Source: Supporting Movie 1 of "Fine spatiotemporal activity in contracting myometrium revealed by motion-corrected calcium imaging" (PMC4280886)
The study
The authors image calcium in 200 µm-thick slices of human uterine muscle (myometrium), taken at elective caesarean section from women at term and not in labour. They write software that follows small bright cell bodies as landmarks, estimates the movement of all the tissue from them, and maps each later frame back onto the first.

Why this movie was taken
It illustrates the method. The slice is loaded with Fluo-4 (grey, brighter when calcium rises) and filmed by confocal microscopy with a 5x objective. Top left: raw images. Top right: the same images after motion correction. Bottom left: computed tissue motion, with a grid of points (red asterisks) and their paths (black lines). Bottom right: computed local contraction field, based on the change in area of small tissue regions; its colour key is not given. Recordings in the study were made at 1 or 2 frames per second; the rate, scale and any drug treatment for this movie are not stated.

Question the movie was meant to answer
How do fluorescence, tissue position and local area change over time and across the slice, and how do the raw and corrected images compare?

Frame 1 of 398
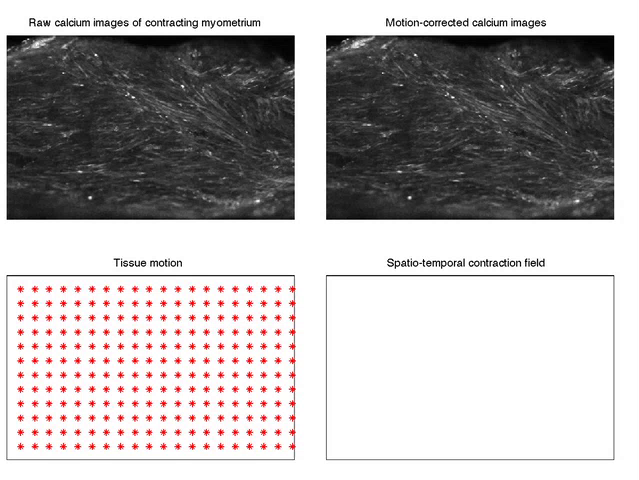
The slice is a sheet of human uterine smooth muscle, whose spindle-shaped myocytes are packed end to end into bundles. In myometrium generally, action potentials pass between myocytes through gap junctions and open L-type calcium channels; the calcium that enters, with some released from stores, binds calmodulin, activates myosin light-chain kinase and drives shortening. Fluo-4 reports the calcium step, while the motion and area maps report the mechanical result. Because a contracting slice carries its cells out of place, a fixed pixel would mix calcium change with movement, which is what the correction must separate.

The muscle appears to be at or near rest. Most myocytes give only dim Fluo-4 signal, with no bundle or region flashing as a unit, although one frame cannot establish baseline calcium. Bundles run in different directions, with an oblique, fanning set meeting others that lie along the slice, so shortening will probably pull unevenly. Scattered small cell bodies are much brighter; they could have high calcium, perhaps from slicing damage, or heavy dye loading, and they can serve as landmarks. Raw and corrected images match, the grid is regular and the contraction field is blank because this frame is the reference, so those panels do not independently show relaxation.

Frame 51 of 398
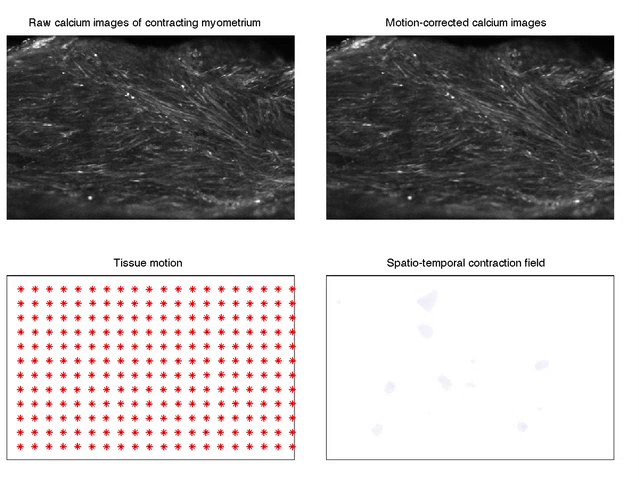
The muscle stays at rest through this interval, which strengthens the earlier reading from a single frame. No bundle brightens as a unit in Fluo-4, the myocytes hold their positions, and the tissue grid remains essentially regular, so there is neither a tissue-wide calcium rise nor measurable coordinated shortening. In resting myometrium generally, potassium conductance keeps the membrane below the threshold for action potentials, while pumps and exchangers keep cytosolic calcium low; that is probably the state here, although brief transients in single cells could escape notice at this scale.

The faint patches in the contraction field wax and wane, often at the same spots, without spreading or strengthening. They are probably small tracking errors around individual landmarks, though slight local strain cannot be excluded. The brightest cell bodies stay bright and in place, which argues against their being caught in a passing calcium transient. With so little movement, raw and corrected images still match, giving a quiet baseline.

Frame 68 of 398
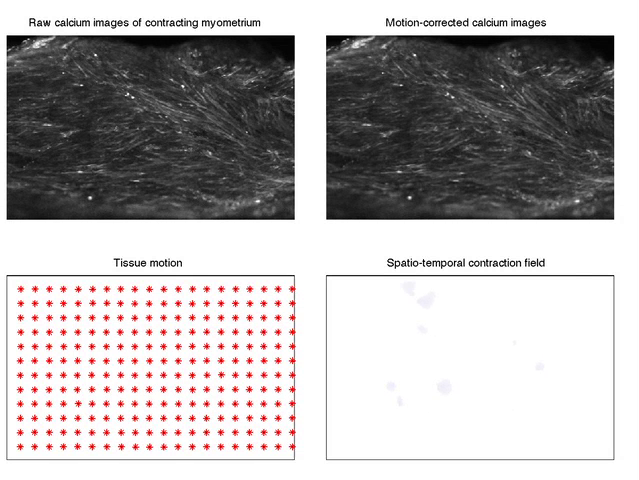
The myometrium remains quiescent mechanically, but calcium may be starting to stir. No single bundle stands out in Fluo-4; instead the whole tissue creeps up together by about 2% over these frames, far too little to see by eye yet larger than the frame-to-frame flicker, with a slight extra step at the end. Slow depolarization toward threshold, letting a few L-type channels open, would raise calcium this way before a burst. A small drift in illumination would look much the same, and Fluo-4 does not report voltage, so this is only a possibility.

The myocytes stay in register with their neighbours, including where the oblique, fanning bundles meet those running along the slice. Had one bundle shortened, it should have tugged on its neighbours there, yet the grid stays regular and raw and corrected images still agree.

The faint contraction-field patches keep fading and returning at a few sites without joining or following a bundle, which further favours tracking error over local shortening. Term myometrium generally contracts in phasic bouts separated by quiet periods, so this stillness probably reflects the interval between bursts rather than inability to contract.

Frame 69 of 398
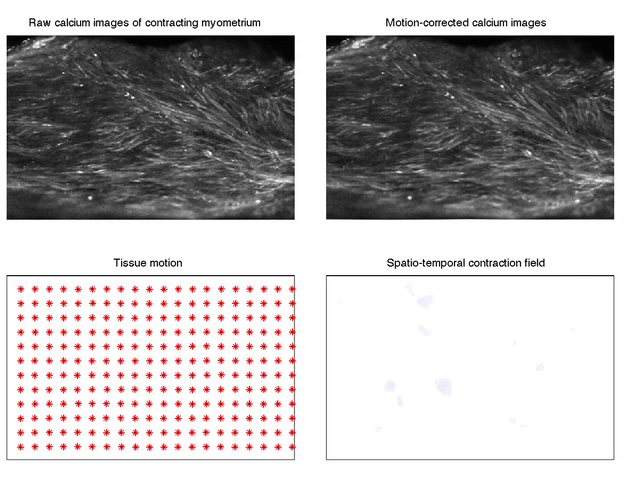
The myometrium leaves rest: its bundles raise cytosolic calcium together within a single frame step. Fluo-4 brightens strongly along whole myocytes in the lengthwise bundles, at the convergence and in the short splayed cluster, but hardly at all yet in the upper fan. That order is probably not recruitment. A confocal scan builds each frame line by line, and the rise grows smoothly down the scan with almost no difference from one end of the slice to the other, as expected if all the tissue fired part-way through this one scan. The upper fan was probably imaged just before the event and the lower bundles just after it.

So fast and widespread a rise probably reflects action potentials spreading through gap junctions and opening L-type channels; calcium diffusing from cell to cell would be too slow to recruit so much tissue at once. In similar slices, all cells in a field join such global transients (PMC4503816). The starting site and direction are not resolved.

Shortening has not measurably begun: the grid remains regular, raw and corrected images nearly match, and the contraction field keeps only its faint scattered patches. Calcium therefore leads movement here, as expected if calmodulin binding and myosin light-chain phosphorylation must come first. The brightening is also not explained by tissue moving.

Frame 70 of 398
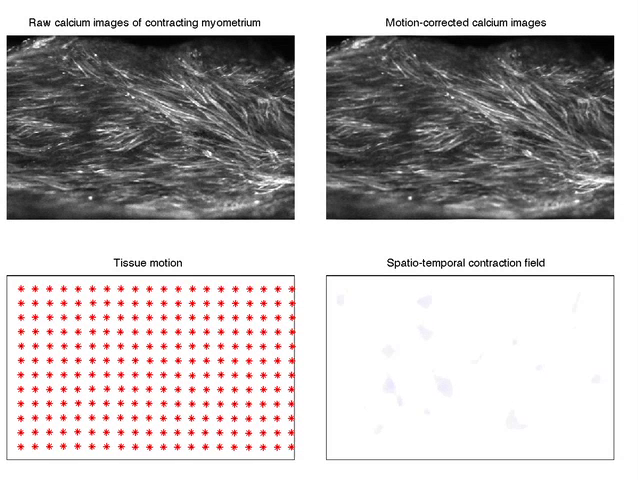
The myocytes are still loading with calcium, and the rise now spans the whole slice. The upper fan makes the largest jump, having been almost unchanged one frame ago, while the lengthwise bundles, the convergence and the splayed cluster climb further from their earlier start. Every region has now made half or more of the gain it will show over the next few scans' trend, and the upper fan continues about where the lower bundles left off, which fits one shared onset caught mid-scan better than late recruitment of the fan. A rise continuing over two frames fits repeated action potentials, or sustained depolarization, holding L-type channels open so that entry outpaces extrusion.

Dark gaps between bundles stay dark, probably connective tissue or poorly loaded or unrecruited cells, so individual myocytes now stand out sharply.

Force is still barely expressed as movement. The landmark cells hold almost the same positions, the grid shifts only marginally, and raw and corrected images nearly match. A few more faint contraction-field patches appear, but they do not follow the bundles, so they could be the first slight strain or still tracking error. Calcium's lead over shortening has therefore lengthened.

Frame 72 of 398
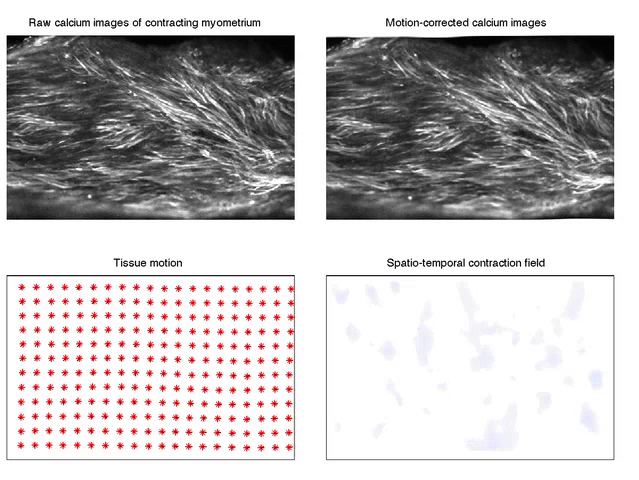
The myometrium now begins to shorten, two to three frames after the calcium rise began. Landmark cells at the upper far side slide obliquely, inward along the slice and toward the upper edge, while those near the convergence move inward from the other end, so the tissue between them draws together. The grid confirms this: along its upper part the two ends move inward, and its rows tilt and bow instead of shifting as one. About a fifth of the tissue travel from rest is typically the steepest stretch of such a curve, and here the landmarks are moving faster at each successive frame. Enough myosin is probably now phosphorylated for cross-bridges to take up slack and overcome the elastic load. If filming ran at the study's 1 or 2 frames per second, the lag is roughly 1 to 3 s, plausible for smooth muscle.

Calcium is still climbing. Fluo-4 brightens further in the fan, the short splayed cluster and the lengthwise bundles, so entry still appears to exceed removal, and the corrected images keep this gain.

The contraction-field patches grow and join in places, now alongside real motion, so some probably report local strain. They remain patchy despite widespread calcium, perhaps because bundles pull on one another unevenly.

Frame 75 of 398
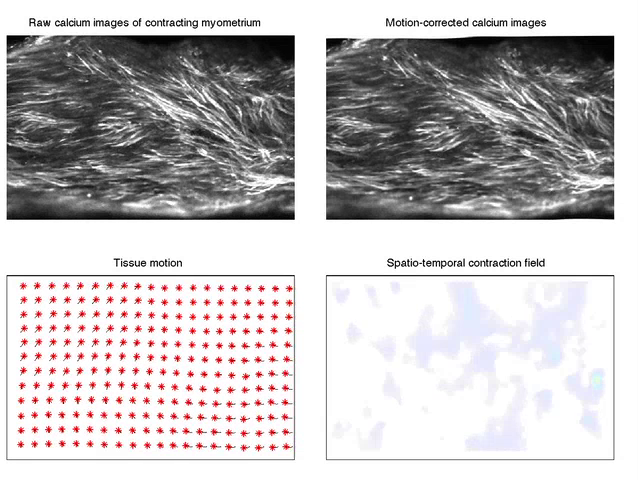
The myocytes are now turning sustained high calcium into progressive shortening. Fluo-4 still gains along the oblique fan and lengthwise bundles, but in smaller steps than at onset, so calcium is approaching a plateau it has not yet reached. Probably continued entry only slightly exceeds removal, and calmodulin-activated kinase keeps phosphorylating myosin, so cross-bridges accumulate and work against elastic tissue. Displacement grows every frame, although its speed is already just past its peak, perhaps because the tissue resists more as it is drawn in.

The two ends of the slice draw together: tissue on the far side from the convergence is carried inward and toward the upper edge, while the convergence and nearby lengthwise bundles move inward to meet it. The upper landmarks are thus drawn obliquely across the fan, not along it toward the convergence.

Contraction-field patches spread and merge over the fan, with the strongest change beside the convergence. Their persistence alongside growing displacement favours real strain over tracking error. Tissue elsewhere moves with little area change, perhaps because it is being pulled passively despite its own raised calcium.

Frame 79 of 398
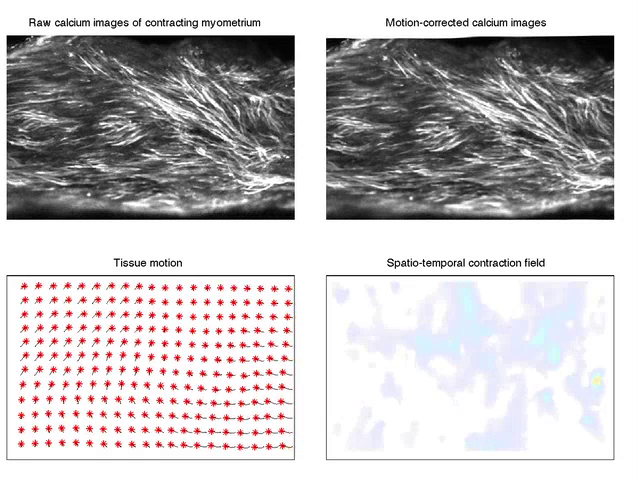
The myometrium keeps shortening as calcium creeps toward its plateau. Fluo-4 still gains a little along the fan, splayed cluster and lengthwise bundles, each step smaller than the last, so entry and removal are nearly balanced. Tissue paths lengthen steadily but more slowly than before. Displacement therefore does not simply mirror calcium: calcium is much nearer its ceiling than the movement is. Probably maintained L-type entry keeps myosin light-chain kinase active, while cycling cross-bridges gradually stretch the elastic connections between bundles.

The two ends continue to close on each other. The convergence and nearby lengthwise bundles travel inward along the slice; the middle of the far side is drawn obliquely inward and upward, while its upper corner has stopped rising and now moves only inward. The contraction field strengthens mainly in the middle of the fan, around the shorter bundles beside it and at the convergence. The grid's own squares shrink where the field is strong, so it marks area loss, about 4% on average so far. Roughly volume-conserving tissue should then thicken in depth, unseen here.

Myocytes now visibly leave their starting places in the raw images. Corrected landmarks beside the fan stay fixed, so the calcium signal there is not a motion artefact, but near the convergence about a third of the displacement is left uncorrected.

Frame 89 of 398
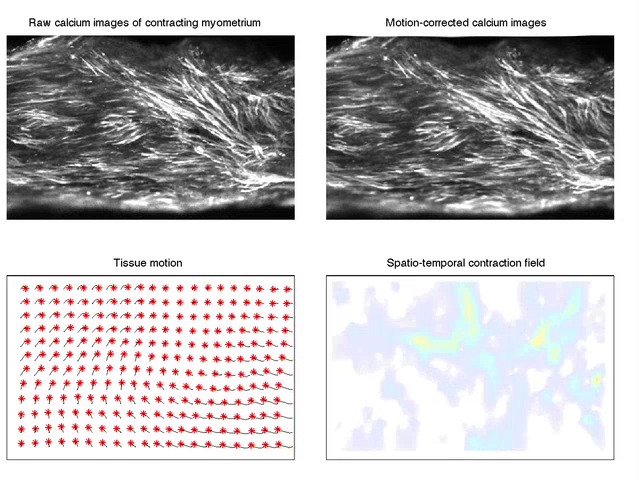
The muscle keeps shortening, more slowly, while calcium settles onto its plateau and area loss concentrates in fewer places. Fluo-4 in the fan, convergence, splayed cluster and lengthwise bundles edges up slightly further and does not dim anywhere as a region, so removal has not yet overtaken entry. Shortening can continue on nearly constant calcium because cross-bridges respond to accumulated myosin phosphorylation rather than to calcium at that instant.

The convergence continues inward along the slice, drawing fresh bright tissue into view at its edge. Tissue at the upper far side instead changes course: its paths hook over, from obliquely upward to inward and slightly down. Probably the balance of pull has shifted toward the fan's own axis, although release of tension elsewhere could do the same.

Scattered contraction-field patches strengthen steadily into two curved bands: one along the fan's far flank, with a limb reaching the upper edge, and one over the fan's upper branches toward the shorter bundles beside it. The tissue has lost about 7% of its area on average and up to about a fifth locally. The flank band lies where the oblique bundles meet lengthwise tissue moving differently, even though calcium is raised widely, suggesting that local stiffness and bundle direction shape shortening.

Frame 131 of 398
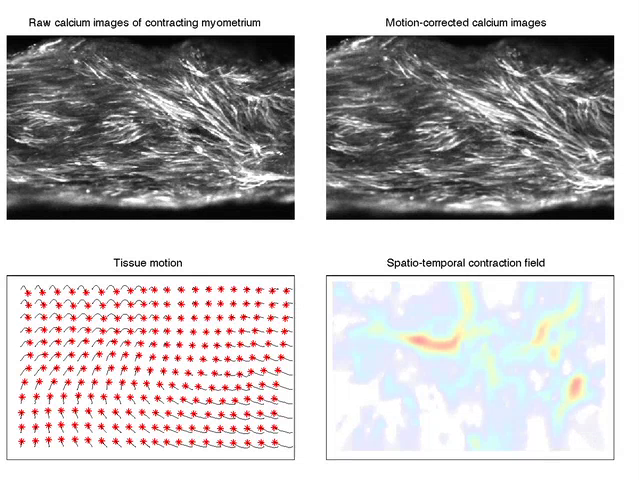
The myometrium slowly deepens its contraction while calcium passes its peak and begins to drift down. Fluo-4 edges up until about a third of the way through these frames, then falls by only a few per cent, and by similar amounts in the lengthwise bundles, the splayed cluster and the fan. Entry is probably weakening slightly relative to extrusion, although so small and uniform a fall could also owe something to bleaching or to cells shifting in focus as the tissue thickens. Existing phosphorylation and slowly detaching cross-bridges (the latch behaviour known in other smooth muscle) could help sustain shortening.

Movement is now much slower than at onset. The convergence adds the last fifth of its inward travel, while the upper far side adds nearly a third and completes its arc, ending inward of and below its starting place as the tissue beneath edges upward. The far side therefore also narrows across its width.

Area loss deepens along the fan's flank to about 30%, then levels off; across the slice it averages about 11%. The band toward the shorter bundles reaches its full strength and holds. A new focus intensifies in steps beside the convergence. Strain is being redistributed between bundles, although the abruptness of that focus leaves local tracking error possible.

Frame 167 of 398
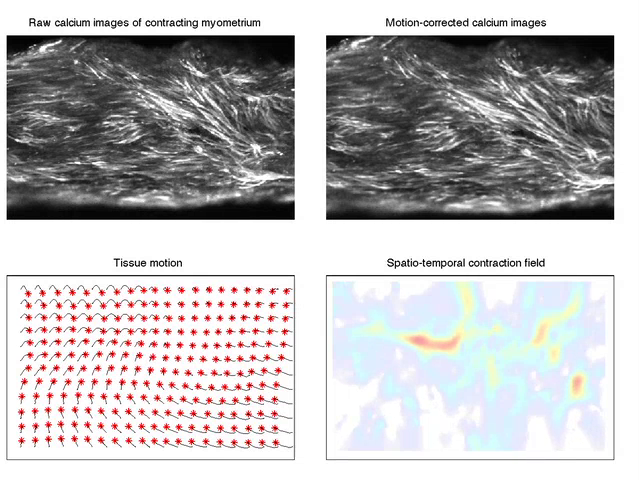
The myometrium holds its shortened length while calcium stays on a high, almost flat plateau that starts to give way in the last two or three frames. Until then Fluo-4 in the fan, splayed cluster and lengthwise bundles declines by little more than its flicker; then all of them turn down together. Continued entry probably supplies enough calcium-calmodulin to keep myosin phosphorylated, with slowly detaching cross-bridges helping to hold length.

The slice's ends stay drawn together and their paths do not lengthen, so shortening along the slice has stalled, probably because active force now balances the elastic recoil of stretched tissue. Only the lower far side still edges upward, narrowing the slice a little more. The contraction-field bands keep their places and strength, with area loss near 12%. The focus beside the convergence persists, so it was not a momentary glitch, though a lasting landmark error remains possible.

Two rounded cells act alone. The isolated one near the lower edge loses its signal in place while neighbouring bundles stay bright, so it has probably leaked its dye through a damaged membrane, although leaving the focal plane is possible. Another, at the lower far side, begins to light up. At 1 or 2 frames per second, tissue calcium would have stayed raised for about 50–100 s.

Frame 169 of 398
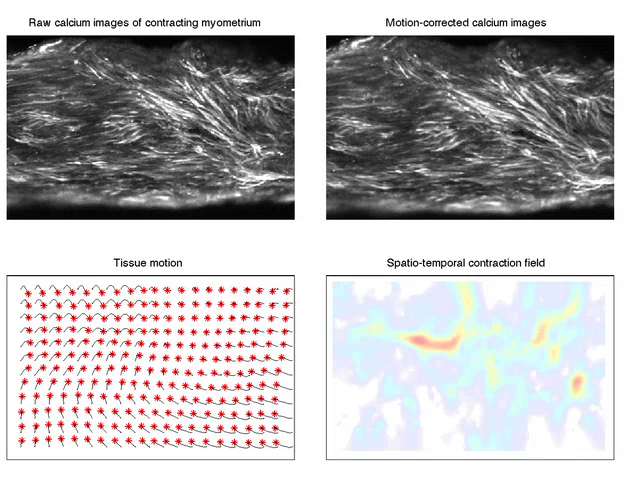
The myocytes are now losing calcium quickly, while the muscle stays shortened. Fluo-4 drops by roughly a tenth of its peak gain in two frame steps, continuing the downturn that had just begun, and it does so alike in the lengthwise bundles, the splayed cluster, the fan and the convergence, so dark gaps between bundles deepen. The convergence still looks brightest, but only because it started at the top of the display range. The drop is seen in both raw and corrected images. With the tissue almost still, movement is a poor explanation, and bleaching alone should not accelerate. Probably the sustained depolarization is ending: as potassium channels repolarize the membrane, L-type channels close and pumps and exchangers outpace entry. Voltage is not measured, so this remains an inference.

Mechanics have not followed yet. Tissue paths show no clear return, and the contraction-field bands and the focus beside the convergence persist. That fits a lag in relaxation, since myosin phosphatase must remove phosphate and cross-bridges must detach before elastic tissue can recoil.

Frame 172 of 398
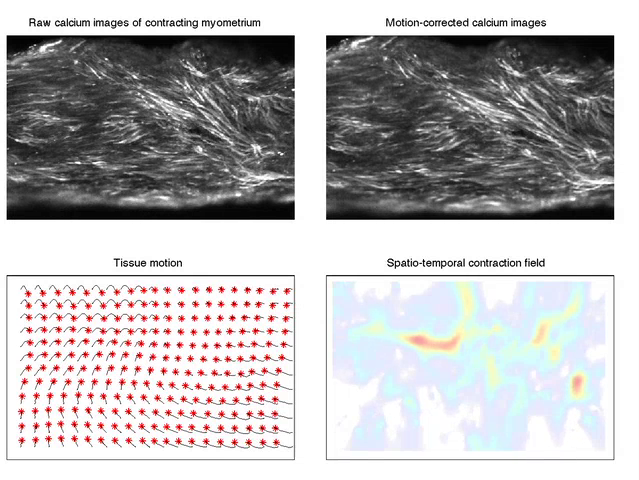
The myocytes are clearing calcium across the whole slice. Fluo-4 falls step by step without rebounding, and by similar amounts in the fan, the splayed cluster, the lengthwise bundles and the convergence, so this is more than flicker. The fall also began within about one frame everywhere, with no bundle leading. Such a shared fall probably means that the electrically coupled bundles are repolarizing together: once L-type channels close, plasma-membrane pumps, sodium–calcium exchange and store uptake can lower calcium in every cell at once. The rounded cell newly lit at the lower far side stays bright through this fall, which argues against a simple loss of illumination and suggests a cell that no longer handles calcium with the rest. More than half the calcium gain remains, so clearance is incomplete, and it is slower than the abrupt rise at onset.

The muscle still holds nearly all of its shortening. The upper far side has not turned back; tissue near the convergence has slipped outward by only a few per cent of its travel, and the main contraction-field bands persist. Calcium therefore leads mechanics on the way down too, probably because myosin dephosphorylation and cross-bridge detachment lag behind.

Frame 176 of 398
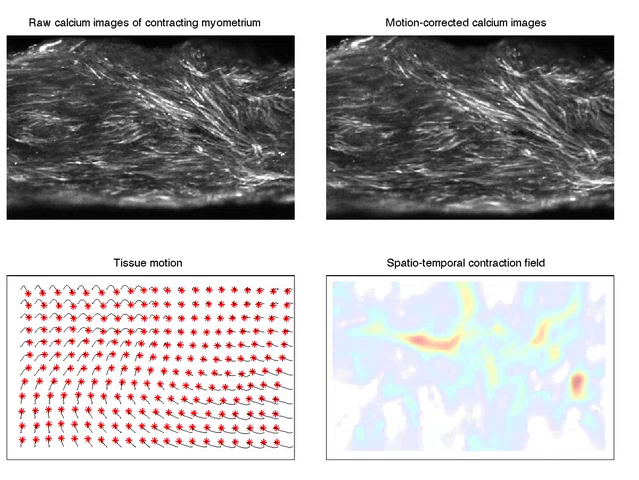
The myocytes keep clearing calcium, and the muscle is just starting to give back length at one end. Fluo-4 falls further at each step in the fan, the splayed cluster, the lengthwise bundles and the convergence together, and has now lost about half of its peak gain. Extrusion and store uptake probably still outpace a dwindling entry. The fan's myocytes remain the easiest to pick out, mainly because they started bright; proportionally they clear nearly as fast as the others.

Mechanical recovery is small but real. Tissue near the convergence edges outward at every step and has recovered about a tenth of its travel, well above the jitter of the resting grid, while the upper far side still holds its place and the lower far side even creeps a little further upward. Relaxation therefore becomes visible first at the convergence end, perhaps because tension falls sooner there or because that end is less constrained. Area loss eases only slightly, mostly in the outer part of the band toward the shorter bundles. The focus beside the convergence does not ease with it, so it may reflect tissue still under local load, or a landmark error.

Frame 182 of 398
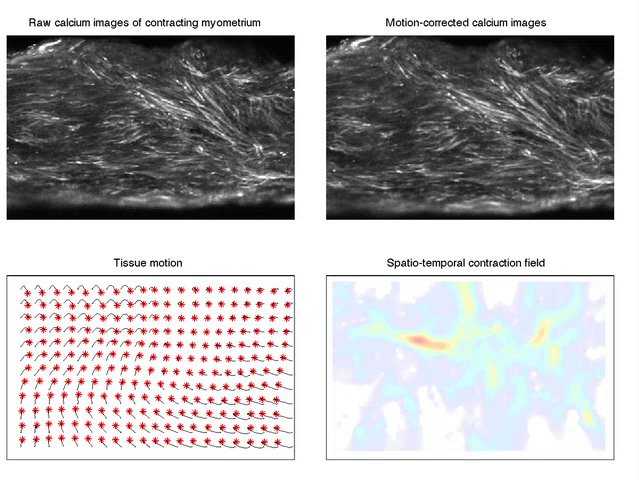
The myometrium is entering early relaxation: calcium keeps falling and both ends are now moving apart, but the slice is still largely shortened. Fluo-4 dims in the lengthwise bundles, the splayed cluster, the convergence and the fan, leaving about two fifths of its peak gain, so removal still exceeds entry without having restored resting calcium. Tissue at each end has given back a little over a tenth of its travel, whereas the lower far side keeps edging upward. The slice thus begins to lengthen before it stops narrowing. This fits myosin phosphatase gaining on the kinase and the first cross-bridges detaching, at different times in differently oriented bundles.

The contraction-field band along the fan's flank narrows, and the outer part of the band toward the shorter bundles fades, while their cores are little changed.

The focus beside the convergence collapses within about four frames, just as another appears nearer the lower edge. Neighbouring tissue scarcely moves and the myocytes there show no matching abrupt calcium change, so a shifting landmark match now looks likelier than the sustained local load I considered earlier, although a small local release of tension remains possible.

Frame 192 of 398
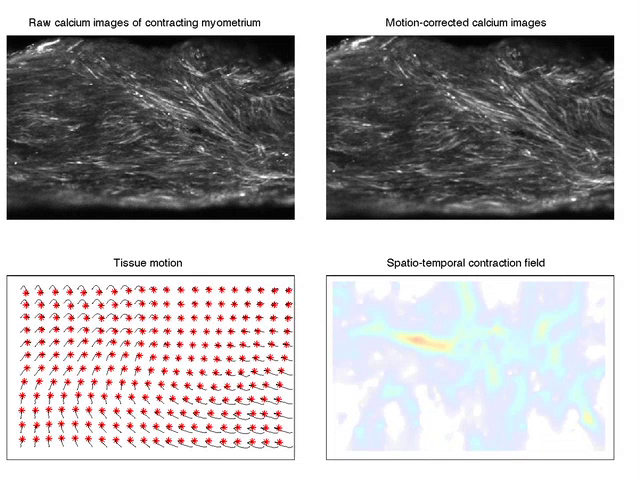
The myometrium is now relaxing clearly, with tissue lengthening as calcium continues its slowing fall. Landmarks near the convergence drift outward along the slice and those at the upper far side drift the opposite way, so the ends separate. The return is about a quarter of the original shortening near the convergence and a third at the upper far side, and its opposed directions make uniform drift unlikely. The lower far side has only now stopped rising and begun to settle back. Myosin phosphatase is probably outpacing the kinase, so cross-bridges detach and stretched connective tissue starts to recoil.

Strain eases unevenly. The band toward the shorter bundles and the limb reaching the upper edge fade in steps but can still be traced, while the core along the fan's flank weakens least. Those shorter bundles may be losing force faster, or neighbouring bundles may be pulling on them less. The spot near the lower edge hardly changes, so it does not track this relaxation.

Fluo-4 dims further in every region, leaving roughly three tenths of its peak gain. Calcium has therefore returned much further toward rest than the tissue has toward its resting length.

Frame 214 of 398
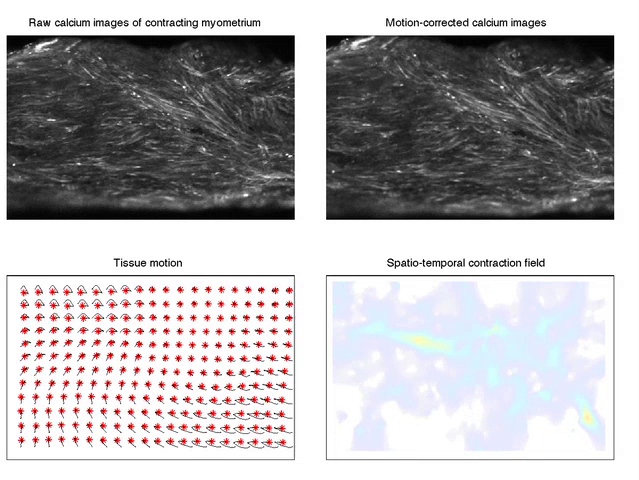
The myometrium is lengthening steadily but slowly, and it does not retrace the route it took while shortening. Tissue at the upper far side heads back along a flatter course beneath its earlier arch, turning the paths into near-closed loops. Lower tissue near the convergence moves outward along a line offset from its inward path. Each loop suggests that the balance of pull differs between loading and unloading: probably bundles lose cross-bridges at different rates while viscous connective tissue delays recoil. The upper far side has recovered nearly two thirds of its travel along the slice, but the convergence end less than half, so the end that began to move back first is now the slower one. Recovery is much slower than the initial shortening.

Strain keeps easing along the fan's flank, whose strong core fades, and among the shorter bundles. The spot near the lower edge instead fluctuates and ends slightly stronger, so it remains a poor guide to relaxation and may be a tracking error.

Fluo-4 dims slowly in all bundles, leaving about a fifth of its peak gain. Calcium is therefore approaching rest, while mechanical recovery continues to lag behind it. The rounded cell at the lower far side stays very bright, out of step with the tissue.

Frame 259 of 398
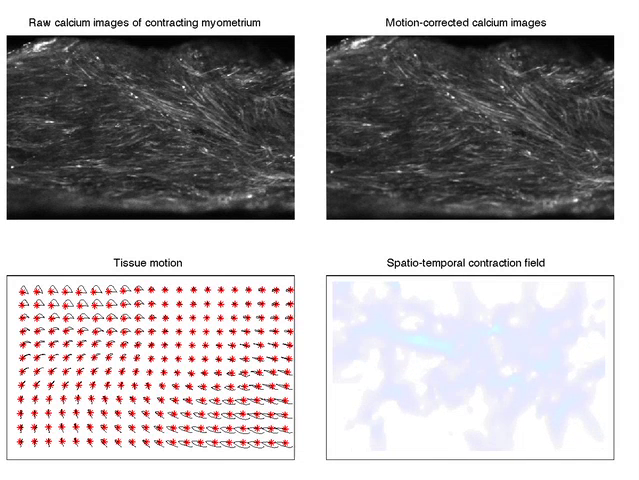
The myometrium has given back much of its shortening, and the recovery looks increasingly passive. Tissue at the upper far side continues toward its starting place, nearly closing its loops with about four fifths of its travel along the slice recovered, while lower tissue near the convergence, still at three fifths, moves outward along its offset return path. The lower far side also settles back toward the lower edge, so the slice widens again as it lengthens. Probably few force-bearing cross-bridges remain, and elastic recoil, slowed by viscous connective tissue, sets the pace.

Area strain along the fan's flank fades gradually to a weak trace, and strain among the shorter bundles is nearly gone. The spot near the lower edge weakens, then vanishes within about ten frames without any matching jump in nearby tissue. That abrupt end still favours a landmark error, although some local strain may have contributed.

Fluo-4 dims slowly, to about a tenth of its peak gain, so most calcium clearance came well before this mechanical recovery. The fan's myocytes stay visible, but that may reflect dye loading as much as residual calcium. No bundle brightens anew.

